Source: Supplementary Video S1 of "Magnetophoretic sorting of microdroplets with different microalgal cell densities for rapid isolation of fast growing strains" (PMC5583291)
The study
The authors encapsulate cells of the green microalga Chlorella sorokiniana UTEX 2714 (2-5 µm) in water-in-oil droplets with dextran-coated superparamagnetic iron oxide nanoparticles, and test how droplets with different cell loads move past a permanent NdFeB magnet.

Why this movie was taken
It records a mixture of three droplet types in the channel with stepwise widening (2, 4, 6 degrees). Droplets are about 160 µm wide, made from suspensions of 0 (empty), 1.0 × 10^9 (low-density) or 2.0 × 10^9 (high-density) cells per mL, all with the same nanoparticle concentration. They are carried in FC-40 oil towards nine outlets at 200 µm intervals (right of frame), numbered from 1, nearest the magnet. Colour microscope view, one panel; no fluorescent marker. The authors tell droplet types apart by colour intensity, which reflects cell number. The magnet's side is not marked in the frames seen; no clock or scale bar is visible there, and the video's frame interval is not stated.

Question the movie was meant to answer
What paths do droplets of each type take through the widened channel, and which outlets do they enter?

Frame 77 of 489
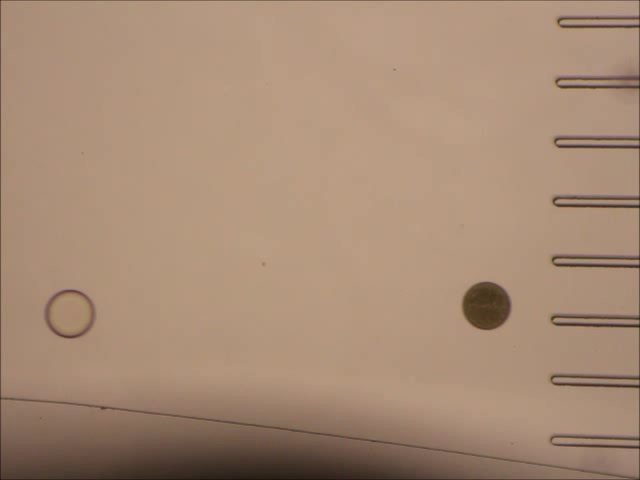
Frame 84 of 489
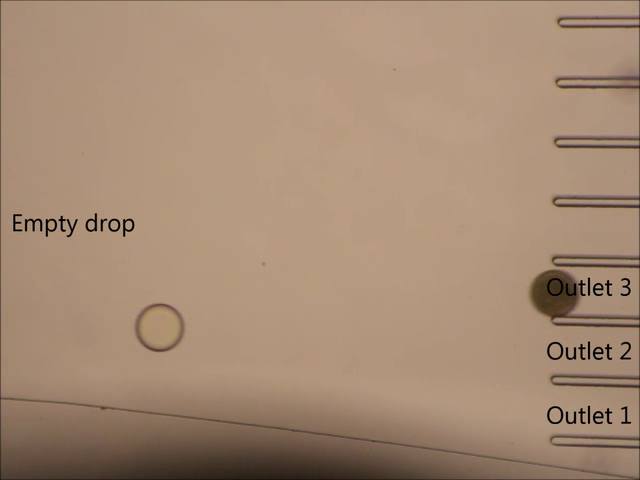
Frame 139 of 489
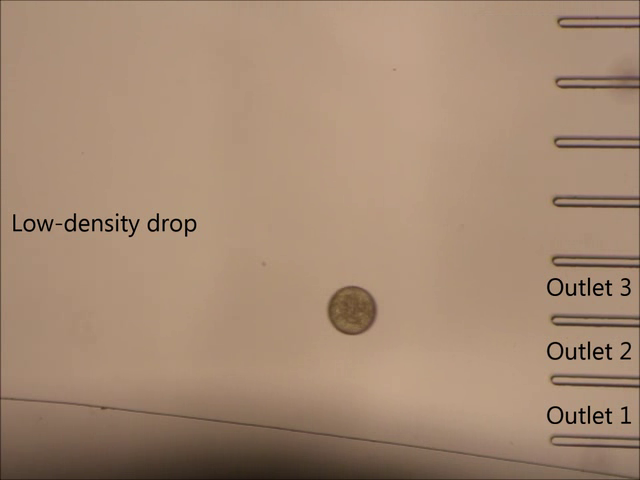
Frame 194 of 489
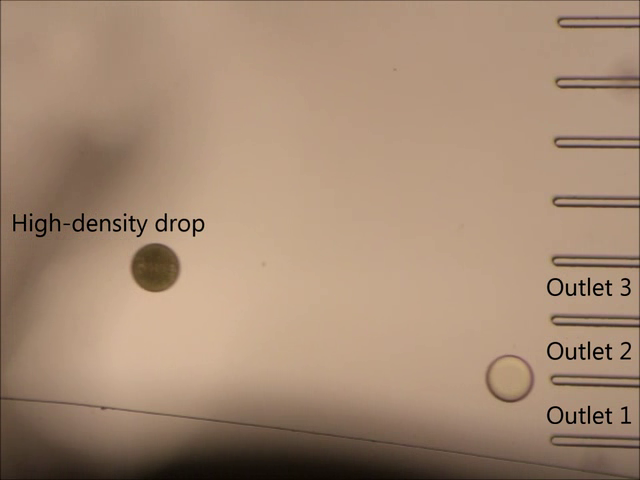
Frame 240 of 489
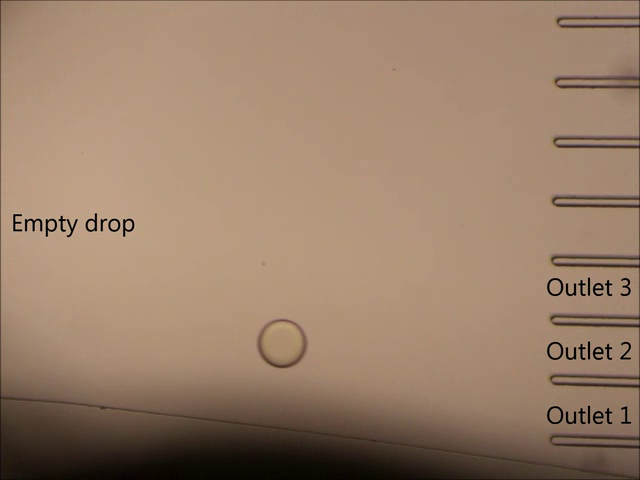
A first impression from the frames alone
The unequal effect of cell load is set mostly upstream; within view the low-to-high gap grows more than the empty-to-low gap. Seen (my measurements in the notes): the empty-to-low gap is about 120-125 µm on entry and 160 µm near the partitions, a growth of about 35-40 µm. The low-to-high gap goes from about 40-45 to 90 µm, a growth of about 45-50 µm. If a pull that steepens toward the magnet were still exaggerating the empty droplets' lead, the empty-to-low gap should grow most here, because those droplets are nearest the magnet. Inference: the visible wall recedes enough for a symmetric channel to widen by roughly 1.3-fold, so oil fan-out alone could stretch 125 µm to about 160 µm, but 40 µm only to about 50 µm. On that reading the in-view magnetic difference is clearest between the two loaded types, while the large empty-to-low gap was made earlier, by a steeper field, a different starting streamline or a threshold effect of having any cells at all.

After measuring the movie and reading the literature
Outlets hide uneven spacing of algae droplets
In one short movie, empty droplets are already well ahead of algae-filled ones when they enter view, the lead of lightly over heavily loaded droplets then widens proportionally more than that of empty over lightly loaded ones, and the outlet slots finally force all three types into near-even 200 µm steps.

Two things could not be tested: there is no magnet-off run of this mixture, and no tracer in the oil. What follows is therefore firm on positions and tentative on cause.

Droplets carrying the same magnetic particles but different numbers of Chlorella cells cross a widening channel toward numbered outlets. The first reader said the big difference, empty versus loaded, is made before the droplets come into view, and that within view low and high loads separate more.

I followed five empty, three low and three high droplets across the free channel. At entry, empties lead low droplets by 124 µm and low lead high by 46 µm; before the partitions the gaps are 160 and 85 µm. The reader's numbers hold. In absolute terms the gaps grow alike (36 and 39 µm; the second is larger in only 31 of 45 triples). As a fraction they do not: 1.24-1.37-fold in all 15 empty-low pairs, 1.70-2.12-fold in all 9 low-high pairs.

How much is just oil spreading? Droplets of all types slow by a similar factor, about 1.31, which by continuity would stretch gaps equally; wall geometry gives 1.14-1.18. These disagree. At 1.31 the empty-low growth is all passive; at 1.18 it has 14 µm to spare. At every value tried the low-high pair gains more: in 43 of 45 triples at 1.14 and 45 of 45 from 1.18 to 1.35. So the active difference in view is clearest between the loaded types, in one short run. Fig. 5b's single droplets agree on the ordering, though there the empty-low gap does not grow.

The cause is open. Empty and high droplets nearly coincide without a magnet in an earlier device, but low droplets were never tested. Wall slowing of empties, uneven outlet suction and particle-dose differences between batches remain; equal diameters rule out size. The authors' mass-based account (Fig. 1) looks too weak: a droplet relaxes in about 0.35 ms and 4,000 cells add about 2% of mass.

The paper places the magnet at the start of the expansion and says the expansion widens gaps, but gives no free-channel gaps. Its Fig. 5d shows evenly spaced positions on a straight line, which outlet fractions times a 200 µm pitch reproduce. In the movie the slots impose steps of about 200 and 187 µm. The nearest paper opened, PMC6190288, compares two classes at an end point only. Interest is modest: device physics, but a caution against reading outlet number as a linear gauge of cell number.

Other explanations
1. Oil fan-out alone, same stretch for both gaps. Against: growth is x1.24-1.37 in 15 of 15 E-L pairs and x1.70-2.12 in 9 of 9 L-H pairs. For: E-L alone fits it at the fitted slow-down. Locally uneven suction by the outlets is not excluded. About 0.15.

2. Different starting streamlines. Against: Fig. 4a and S3, E and H nearly together without a magnet, but in another device and never for low-density droplets. About 0.1 for all types; open for L.

3. Wall drag or field shape holding back empties. For: empties' centres run about 250-300 µm from the wall. Against: by geometry they still drift fastest (90-99 µm against 73-87 L and 42-58 H). About 0.35 as a contributor.

4. Batch differences in nanoparticle dose: each type is its own suspension, so type and batch are confounded. Against: Fig. 3b shows only about 7 µm between 4 and 5 mg/mL. About 0.25.

5. Cell binding of particles, or a threshold for having any cells. Untested; a simple threshold does not explain continuing L-H divergence. About 0.15.

6. The paper's mass account. My estimate: relaxation time about 0.35 ms in FC-40 (about 4 mPa s, recalled value), 4,000 cells add about 2% mass, giving nanometre shifts. Less than 0.02.

7. Tracking or size artefact. Rejected: smooth tracks, equal diameters.

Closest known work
Nearest opened besides the source: PMC6190288 (opened in part). Same: droplets with dextran-coated particles, cell-bearing ones deflected less; deflection treated as terminal Stokes drift times exposure time, with cells displacing particles. Differs: one cell per droplet, two classes, end-point positions only; no second load step and no gap along the channel.

PMC5583291 (source, opened): same experiment; expansion amplification stated; only outlet-binned positions plotted.

Left as new: the unequal free-channel gaps, their unequal fractional growth, and the mismatch with Fig. 5d.

Abstracts only, not opened: PMC12239069, PMC7375242, PMC10145302, PMC9764809, PMC6514169, PMC5977306; none of these abstracts concerns cell-load spacing along a widening channel.

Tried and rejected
Against my reading:
- Absolute growth does not differ (31 of 45).
- The speed-based and wall-based stretch factors disagree (1.31 against 1.14-1.18), so a symmetric two-dimensional flow picture is incomplete; with the wall-based one, E-L also shows 14-19 µm of excess.
- Spread among the 5 empties grows 10.8 to 17.2 µm, x1.6, more than passive stretch, so empties too diverge among themselves; L spread barely grows (4.9 to 5.3) and H x1.4 (7.2 to 10.0).
- Unfitted segment speeds differ slightly by type.
- Fig. 5b shows no E-L growth.

Method: first linking fragmented and was redone. Upper wall is unseen: half-width implies about 1.96 mm if outlet 5 is central, against 2.4 mm stated; both tried. Entry position also predicts drift within types (E slope 0.55, n=5; H 0.28, n=3), too few to interpret. Frame timing is uneven, so speeds are used only as ratios. Wall picks at x=485, 575, 605 and 635 were wrong and excluded.

